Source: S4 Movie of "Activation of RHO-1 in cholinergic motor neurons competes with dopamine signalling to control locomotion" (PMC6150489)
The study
The authors express a constitutively active form of the small GTPase RHO-1 in cholinergic neurons of C. elegans, measure how the worms move, and test what dopamine signalling and the dopamine re-uptake transporter DAT-1 do in that movement.

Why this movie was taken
It is a representative recording of a control strain, dat-1(ok157), a deletion mutant without functional DAT-1 and without active RHO-1. A single worm is filmed in bright field on an agar plate; there is no fluorescent marker and only one panel. The methods for curvature measurements describe 1-day-old adults moved one at a time to low-peptone plates with an OP50 bacterial lawn, left 30 min, then recorded for 5 min with Worm Tracker 2.0.4; the paper does not say outright that this clip comes from those recordings. No clock or scale bar is visible in the frames supplied, and the frame interval is not stated. About half of the file's frames are duplicates.

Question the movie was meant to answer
How does a worm lacking DAT-1 alone crawl, and how deep are the bends along its body compared with wild type?

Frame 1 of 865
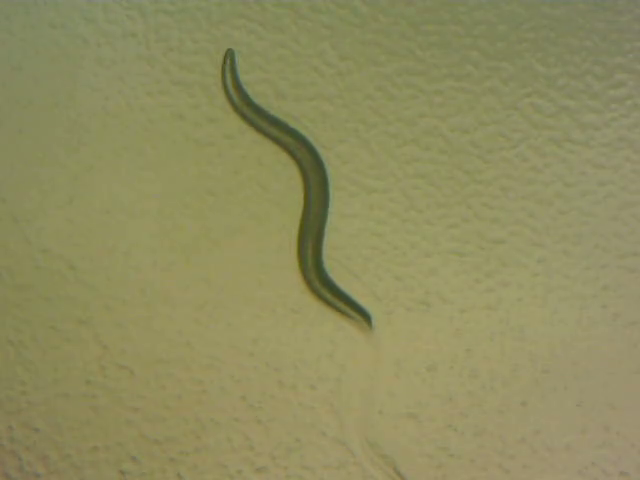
This worm's crawling depends on a motor circuit in which cholinergic neurons excite body-wall muscle on one side of the body while GABA neurons relax the opposite side. Alternating dorsal and ventral contraction, passed from head to tail with the help of stretch feedback in the motor neurons, makes a travelling wave that pushes against the groove the worm presses into the agar. Dopamine tunes this circuit: in other work, mechanosensory dopamine neurons sense the bacterial lawn and slow the animal, partly through receptors on motor neurons. DAT-1 normally pumps released dopamine back into those neurons, so its loss should prolong extracellular dopamine signalling. Without active RHO-1 in the cholinergic neurons, this animal shows what the transporter's absence does alone to bend depth and propagation.

The mutant holds a smooth, coordinated posture, with alternating bends in the anterior, middle and posterior body and no coil or kink, so opposing muscles are being contracted in an orderly pattern. The bends look moderate, though one posture without a wild-type worm cannot show whether they are altered. A sinuous track trails from the tapered rear end, suggesting that it has been crawling forward, with the opposite, rounded end probably the head.

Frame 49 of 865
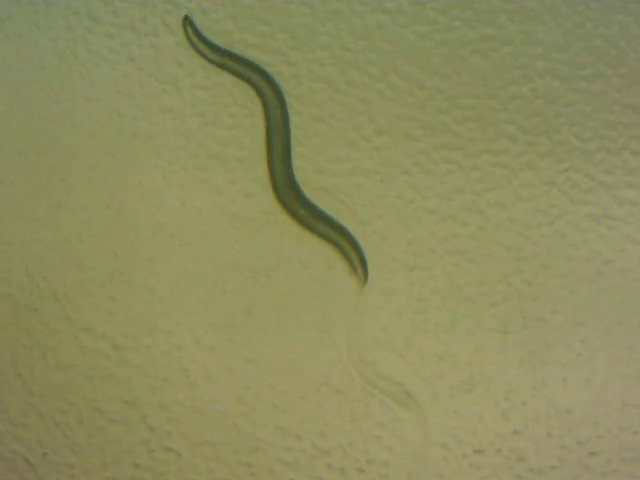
The mutant's forward-crawling circuit is running steadily, sending new bends from head to tail without a pause or reversal. The rounded leading end is now confirmed as the head. It swings to one side and begins to curve back, completing most of an undulation cycle, while the bend that began at mid-body travels to the tail and the one behind the head reaches the posterior half. B-type cholinergic motor neurons, which drive forward crawling in other work, are probably relaying each bend to the next segment through stretch feedback.

The bends stay nearly fixed on the agar while the body slides through them, and the tail leaves a matching track, so muscle force becomes thrust with little slip; a stage shift hides part of the advance. In liquid, dat-1 mutants can become paralysed by excess dopamine acting through DOP-3, but this animal shows no such failure on agar. Bends remain moderate along the body, though a subtle change in depth would need measurement against wild type.

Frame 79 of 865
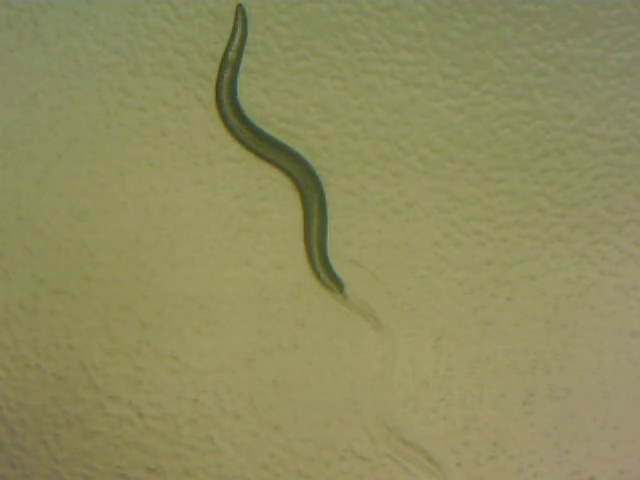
The forward-crawling circuit starts its next half cycle: the head of the mutant sweeps across to the opposite side, and that curve becomes the new anterior body bend. The nose then straightens out of the turn, and its tip begins to curve back, so muscle on the other side is probably taking over. In other work, head motor neurons such as SMD and RMD help generate these alternating swings, while B-type neurons pass each bend along the body.

The anterior and mid-body bends hold their places on the agar as the worm slides through them by nearly a quarter of its length, most of it after the stage settles. They therefore move backward along the body about as fast as it advances. The rearmost bend runs off the tail, which leaves a fresh groove. Losing DAT-1 has not disrupted the hand-over between opposing muscles here. Bend depth still looks moderate, with no obvious flattening or exaggeration, but wild type is needed for comparison.

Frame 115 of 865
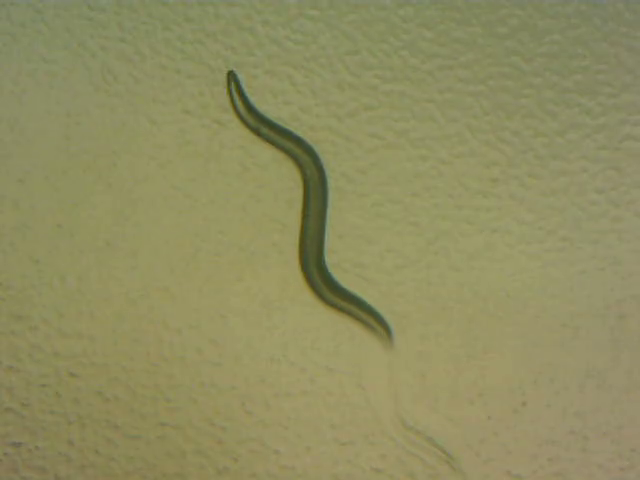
The forward motor programme completes a little more than another half cycle in this mutant, so dorsal and ventral muscle have exchanged roles along the body. The nose swings until it points nearly across the direction of travel, then straightens and turns back, placing a new bend in the anterior half. The bend that lay behind the head at the start is now in the posterior third, and the former mid-body bend has reached the tail.

The travelling bend keeps much the same curvature from front to rear, so excitation is probably handed along the B-type motor neurons without fading, while GABA neurons relax the opposite muscle. Between stage shifts, each bend holds its place on the agar. The worm gains about a third of its length, slightly more than half a wavelength, so slip is small. Losing DAT-1 has neither stalled the rhythm nor weakened its spread here, but a modest change in bend depth would still need wild type for comparison.

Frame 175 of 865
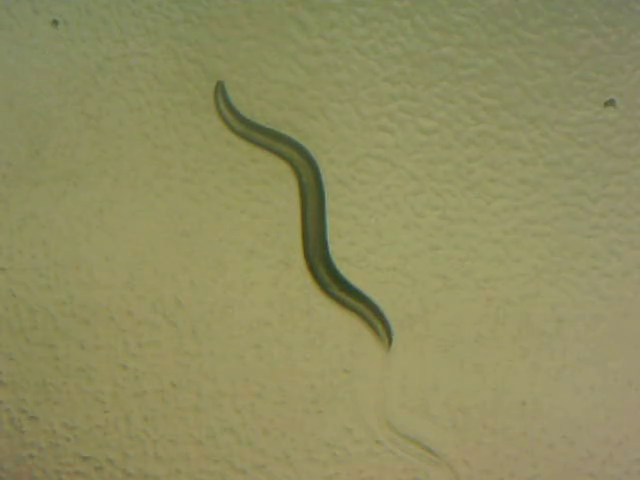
The mutant's forward-crawling circuit completes one full cycle, and the body returns almost exactly to its earlier posture, with dorsal and ventral muscle each having taken a turn at every level. The head straightens along one arm of the wave, then sweeps to the opposite side until the nose points well off the line of travel, and finally curves back. The bend that lay in the anterior half has reached the tail, while the one just behind the head now occupies the posterior third.

Each cycle carries the worm forward by roughly one wavelength, about half its body length, so thrust is still produced with little slip. The close repeat suggests that the head rhythm and its relay along the B-type motor neurons remain stable. Prolonged dopamine signalling, expected without DAT-1, is therefore not progressively slowing or flattening the wave here. Bend depth is again moderate and similar from cycle to cycle, but whether it equals wild type is still unmeasured.

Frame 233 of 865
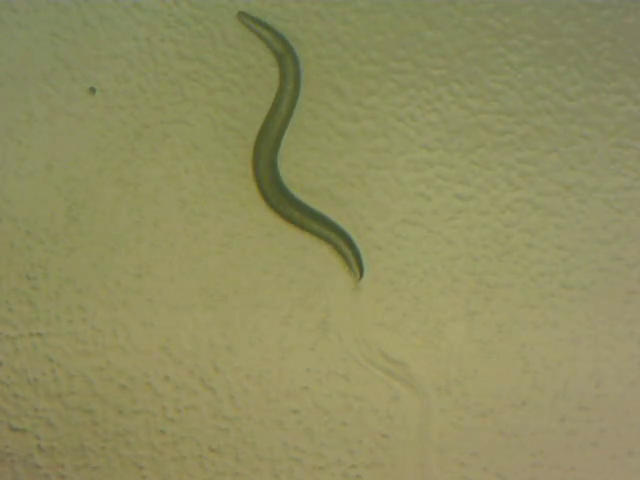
The forward-crawling circuit keeps its rhythm through almost another full cycle, but the mutant's head now sets a deeper bend than the last few. The head straightens, sweeps well across the line of travel, then swings back the other way, so opposing neck muscles still exchange roles promptly. The deep curve laid down behind the head turns the body through roughly 80 degrees, against about 45–60 for the bends before it, and reaches mid-body almost undiminished, which supports a relay along the B-type motor neurons that copies head input faithfully. The earlier mid-body bend reaches the tail, and the one behind it runs off.

Tail and head advance steadily by nearly half a body length, close to the distance the bends travel backward, so slip stays low. The larger swing turns the worm's course slightly, probably as ordinary steering rather than a gait change. It qualifies my previous note that bend depth is similar from cycle to cycle: depth varies within this one animal, so comparison with wild type needs averages over many cycles.

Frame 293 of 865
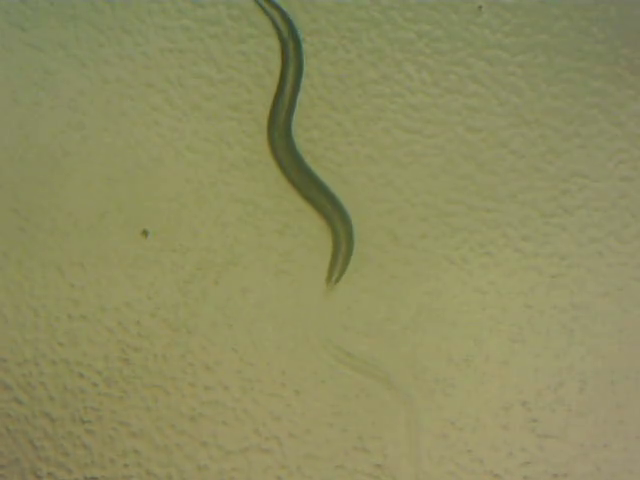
The mutant's forward circuit completes nearly another full cycle, but the head's next swing is smaller, so the wave returns to moderate depth. The nose comes off its turn, swings only slightly past the line of travel to the other side, then curves back again. That swing leaves a shallower mid-body bend than the one occupying this position a cycle earlier, which has now run off the tail. The bend that lay behind the head reaches the posterior third still clearly curved. Because each bend keeps roughly its own depth, the shallower one probably reflects weaker head drive, not failing relay along the body.

That posterior bend has stayed at one spot on the agar while the worm slid through it by about half a body length, so thrust still comes with little slip. The deep swing was therefore transient, consistent with steering. Without DAT-1 the worm keeps crawling at a similar cadence, with no pause or reversal; wild type is still needed to judge bend depth.

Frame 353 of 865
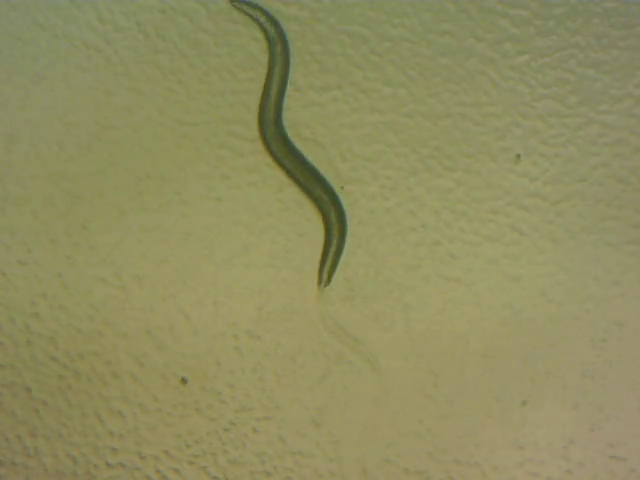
The mutant's forward circuit completes another full undulation and brings the body back almost to its starting posture, so opposing muscles have again exchanged roles along its length. The head turns well to one side, curves back until it points across the line of travel the other way, then begins its next turn. The first turn's bend moves to the posterior third and the countercurve to mid-body, while the former mid-body bend leaves at the tail.

Both new bends stay almost fixed on the agar as the worm advances nearly half its length, about one wavelength per cycle, so the muscle wave still grips the surface with little slip. Mid-body depth remains moderate, close to the previous cycle. In other work, active RHO-1 increases acetylcholine release and bending. Here, the presumably prolonged dopamine signal without DAT-1 produces no obvious exaggeration or stalling, although a modest effect would need wild-type measurements.

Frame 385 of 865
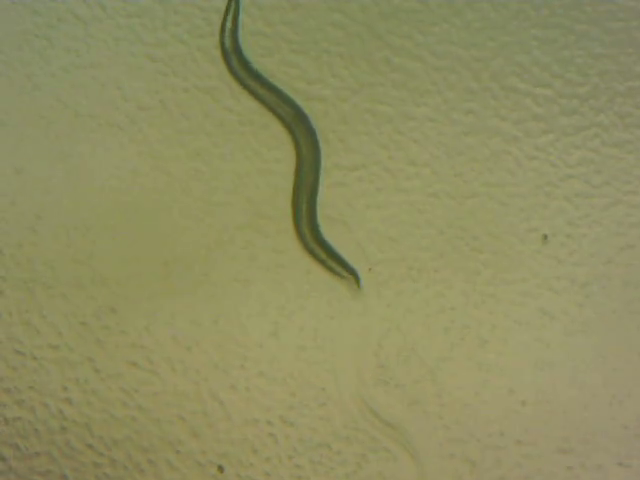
The forward-crawling circuit completes about half an undulation, so opposing muscles have exchanged roles at most levels of the mutant's body. The head, which pointed well to one side, straightens and curls back to set a new anterior bend. Its nose ends roughly along the line of travel, just out of view. The former anterior bend is now at mid-body and the old mid-body bend in the posterior third. The rear bend has almost run off, surviving as a small hook where the tail follows the groove.

Bends hold their places on the agar while the tail advances by about a quarter of a body length, so slip remains small and cadence close to the last cycle's. In other work, DOP-3 signalling lowers acetylcholine release from motor neurons. If dopamine lingers here without DAT-1, it is not visibly weakening the relay: mid-body curvature stays moderate as the wave passes, though a small reduction relative to wild type would go unnoticed.

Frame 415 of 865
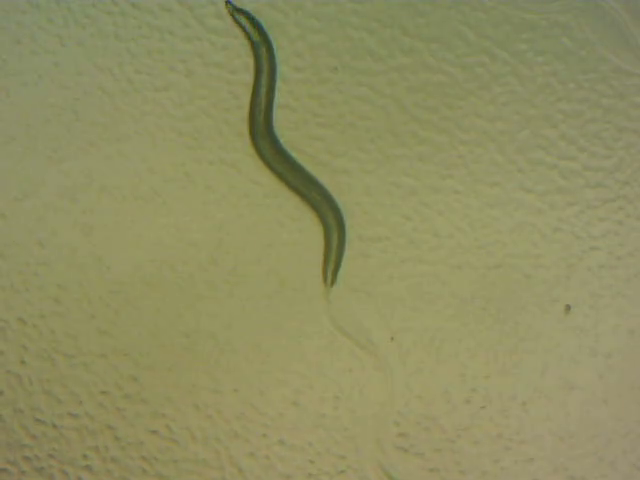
The mutant's forward circuit completes about another half cycle, so opposing muscles have again exchanged roles along most of the body. The head comes back into view pointing near the line of travel, then swings smoothly to one side, and its curve becomes a fresh anterior bend. The previous anterior bend now lies closer to mid-body, the former mid-body bend is in the posterior third, and the rear bend has run off, its shape preserved in the groove behind the tail.

The two older bends hold their places on the agar while the tail advances about a quarter of a body length, as in the last half cycle. Each bend keeps close to its starting depth, so relay between B-type motor neurons is probably still strong. With bacteria-triggered slowing known to use dopamine, lingering dopamine could cause bouts of slowing, but cadence here stays even. Moderate bends still cannot be ranked against wild type.

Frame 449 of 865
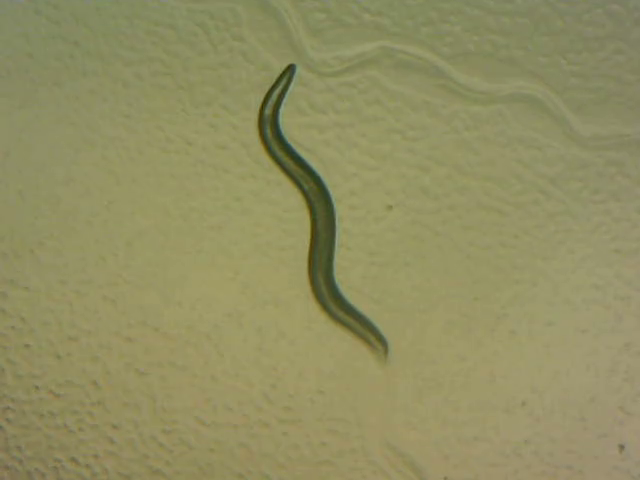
The mutant's forward circuit completes about another half cycle but is already losing pace. The nose, pointing off to one side, moves back through the line of travel and curls the opposite way, setting a new anterior bend. The former anterior bend now lies at mid-body, the former mid-body bend in the posterior third, and the rear bend is almost gone, leaving a small hook at the tail.

Measured against fixed marks on the agar, the two older bends hold their places while the tail advances only about a fifth of a body length. Sliding per frame falls to roughly half its earlier rate late in the interval, while moderate curvature persists. Forward drive therefore appears to weaken without loss of muscle tone, although increased mechanical load cannot be excluded.

The head is now close to an older sinuous groove of unknown origin. Contact could supply a touch cue, and dopamine neurons take part in sensing surface texture in other work (PMC5370180), but the slowing begins while the nose is still short of the groove, so touch is unlikely to have started it. Spontaneous slowing also occurs in wild type, and bend depth still awaits comparison.

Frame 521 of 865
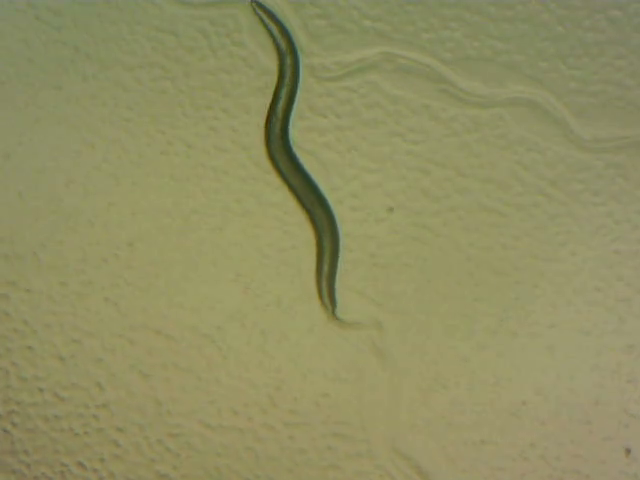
The slowing of the mutant's forward circuit deepens into a stall as the head reaches the old groove, and then crawling restarts. The nose moves along the groove's edge and straightens, and the trunk stops. The nose then curls the opposite way before the body moves, and forward sliding resumes as the head enters the groove. This half undulation takes more than twice as many frames as the previous ones.

Head turning while the trunk waits suggests that local head motor neurons are active while forward drive to the B-type neurons is reduced. A touch or texture cue may prolong the stall, but the worm was already slowing before contact. Dopamine neurons could contribute, with signalling prolonged without DAT-1, but wild-type worms also pause spontaneously.

At the restart the rear body slips: the bend there moves rearward and tightens into a sharp hook while the tail tip barely shifts, so muscle force there briefly deforms the body instead of pushing it forward. The tail then follows this new hook out, leaving a kink in its track. The former anterior bend reaches mid-body, and the one behind it reaches the posterior body with its curvature unchanged. There is no clear reversal or lasting paralysis.

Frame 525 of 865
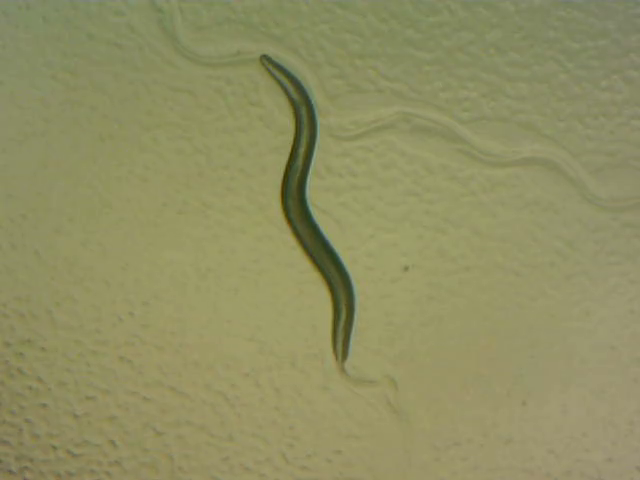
The mutant's forward drive has picked up again after the near-stall at the old groove, and no new bend forms in this short interval. Against a fixed mark on the agar, the tail slides forward by about 4% of body length, roughly the pace before the stall; most of the worm's larger apparent displacement is a stage shift. This suggests that the forward circuit's slowing was transient, with no sign here of a lasting dopamine-driven arrest without DAT-1, although the interval is too brief to measure rhythm.

The anterior, mid-body and posterior bends all stay nearly fixed on the agar, so the slight slip on restart is not continuing. The nose now points along the old groove, whose edge flanks the anterior bend. The groove may therefore be guiding the head mechanically, making this anterior curvature a less clean readout of head motor drive. Mid-body bend depth remains moderate.

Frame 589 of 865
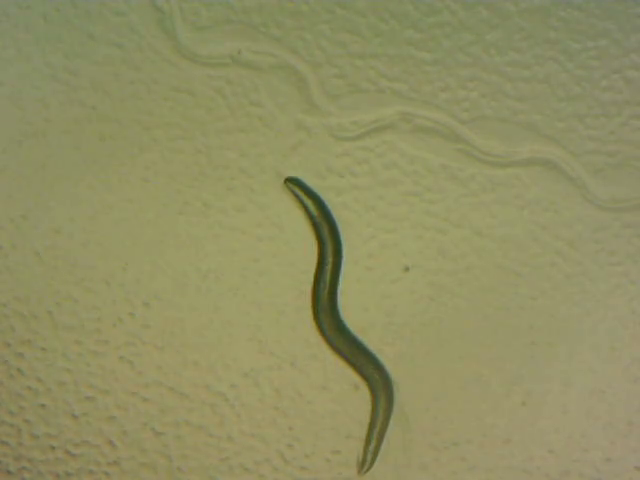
The mutant switches from forward crawling to a clear, sustained reversal, the first seen here. After a short further advance, the nose curls along the old groove and progress stops. The tail then leads while the head withdraws by roughly 0.4 to 0.5 of a body length, against stationary agar marks. The forward recovery I described last time was therefore brief.

In other work, AVA interneurons and A-type cholinergic motor neurons drive backward crawling while forward drive is suppressed. Here, new bends form near the tail and travel headward along the body while staying near their places on the agar, as expected if that circuit has taken over. The tail first meets the kink it left at the restart, then leaves its old groove for fresh agar.

Nose contact with the groove could have triggered the switch, but spontaneous reversals also occur in wild type, so it cannot be attributed to DAT-1 loss. Backward sliding per frame is about a third faster than the steady forward pace, and bends stay moderate, which argues against dopamine-driven paralysis. By the last few frames the backward run has almost stopped.

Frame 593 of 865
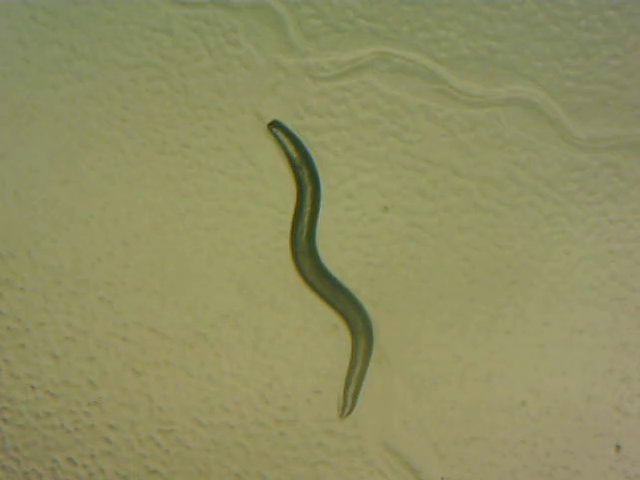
The reversal appears to be losing drive, leaving the mutant almost at rest in its S-shaped posture. Measured against the agar speck and old groove, head and tail shift tailward by only about 1–2% of body length, less than the steady forward pace would give over a similar interval; nearly all the larger displacement is a stage shift. The anterior, middle and posterior bends keep their curvature and stay almost fixed on the agar, and no new bend starts at either end.

Holding curvature while barely moving suggests that opposing muscles keep their tone as rhythmic drive from the A-type neurons wanes, perhaps just before forward drive resumes. No forward step is visible yet, and with only a few frames this could be a momentary lull. Wild-type worms also pause between backward and forward runs, so nothing here points to DAT-1 loss. The posture is not limp or flattened, unlike what dopamine-driven paralysis might produce.

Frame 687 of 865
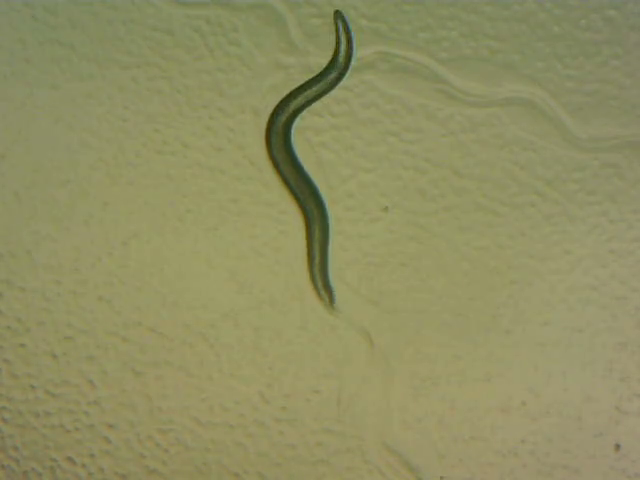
The lull ends as the mutant's forward circuit takes over, and a deep head swing begins to turn the worm onto a new course, without the body doubling back as in an omega turn. The head starts first: the nose bends further to one side and then curls the opposite way, while the tail gains only about 8% of body length. Drive falters again as the nose comes up to the old groove, and the head straightens over a motionless trunk. The worm then surges almost 0.3 of a body length, slightly faster than its earlier forward pace; the onset is so abrupt that frames may be missing there. Head motor neurons are probably active before AVB and B-type neurons fully engage the trunk, as at the first stall.

The new head swing lays down an anterior bend of roughly 80–90 degrees, the deepest so far, which stays put on the agar while the old posterior bend runs off the tail, leaving its groove. The posterior body is shallower because it still carries the bend formed before the restart.

The head now crosses the old groove, so the groove does not block crawling, although this pause, like the first, came with the nose near its edge. The rest before it came with the head clear of the groove. Without DAT-1, both directions remain available; whether such pauses are more frequent than in wild type cannot be told here.

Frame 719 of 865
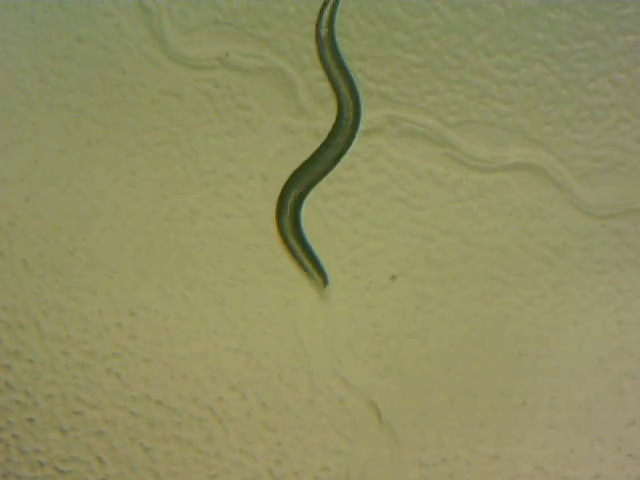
The mutant's forward circuit has settled back into a steady rhythm, completing about half an undulation without stalling. The nose swings off to one side, straightens, then curves back out of view, laying down a new anterior bend. The former anterior bend is now near mid-body, and the deep bend laid down at the restart has reached the posterior third with little loss. The shallow rear bend has run off the tail. This supports the earlier reading that the posterior was shallow only because it carried an older bend, and that the B-type relay still copies head input faithfully.

Against the agar speck, the tail advances steadily by about a quarter of a body length, matching the early pace, while the two older bends hold their places, so slip is small. The anterior trunk now crosses the old groove without slowing, so texture is not holding back forward drive. The pauses were temporary. Even without DAT-1, full cadence returns, though bend depth relative to wild type remains unmeasured.

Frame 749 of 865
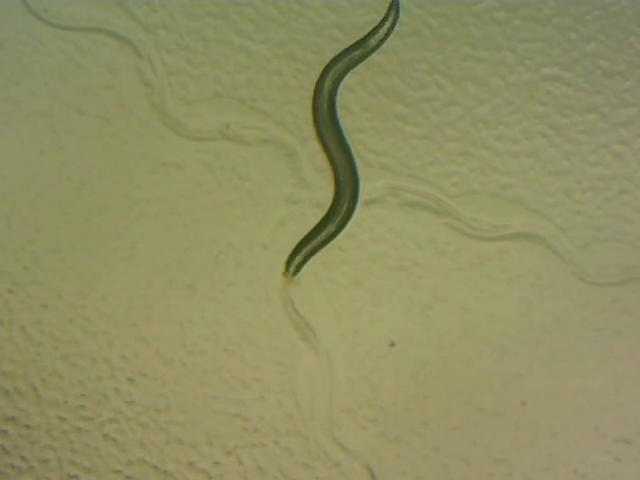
The mutant's forward circuit keeps its recovered rhythm, completing about another half undulation, so opposing muscles have exchanged roles along most of the body. The head, back in view, swings farther to one side and completes the bend it had just started. The nose tip then curls back toward the line of travel, so head muscle on the other side is probably taking over. The new anterior bend approaches mid-body, the former mid-body bend reaches the posterior third, and the deep restart bend is running off the tail, its curve preserved in the groove.

Against the agar speck, the tail again advances about a quarter of a body length, while the two remaining bends hold their places. The B-type relay is thus probably strong along the whole trunk, with little slip. The posterior trunk now crosses the old groove without a pause, further weakening the idea that its texture alone halts the worm. Without DAT-1, bends remain moderate; only wild type can show whether they are altered.

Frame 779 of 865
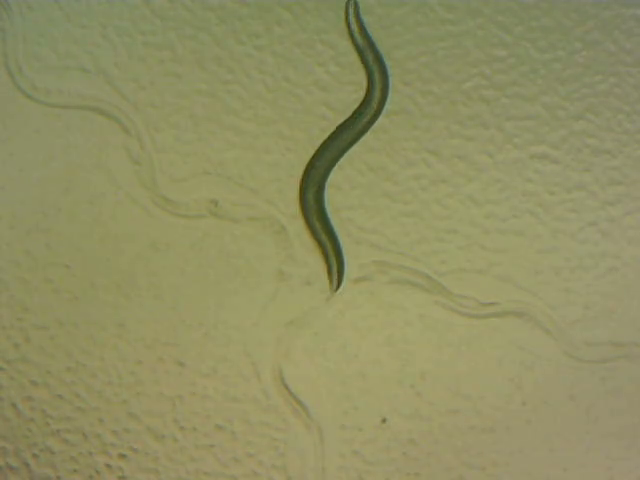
The mutant's forward circuit completes roughly another half undulation at an even pace, with muscle on opposite sides again exchanging roles along most of the trunk. The nose hooks to the other side, widens into a full swing that becomes the new anterior bend, then straightens toward the line of travel. The previous anterior bend reaches the posterior third still clearly curved, while the bend ahead of it is running off the tail. Transmission along the B-type neurons, with GABA neurons relaxing the opposing muscle, therefore probably remains reliable into the rear body.

Against the agar speck, the tail gains about a quarter of a body length in near-equal steps, and the older bends hold their places, so slip stays small. The tail now reaches the old groove, so nearly the whole worm has crossed it without another stall. Half cycles before the pauses covered a similar distance in a similar number of frames, so lingering dopamine without DAT-1 is not progressively slowing this worm. Bend depth remains moderate, but unranked against wild type.

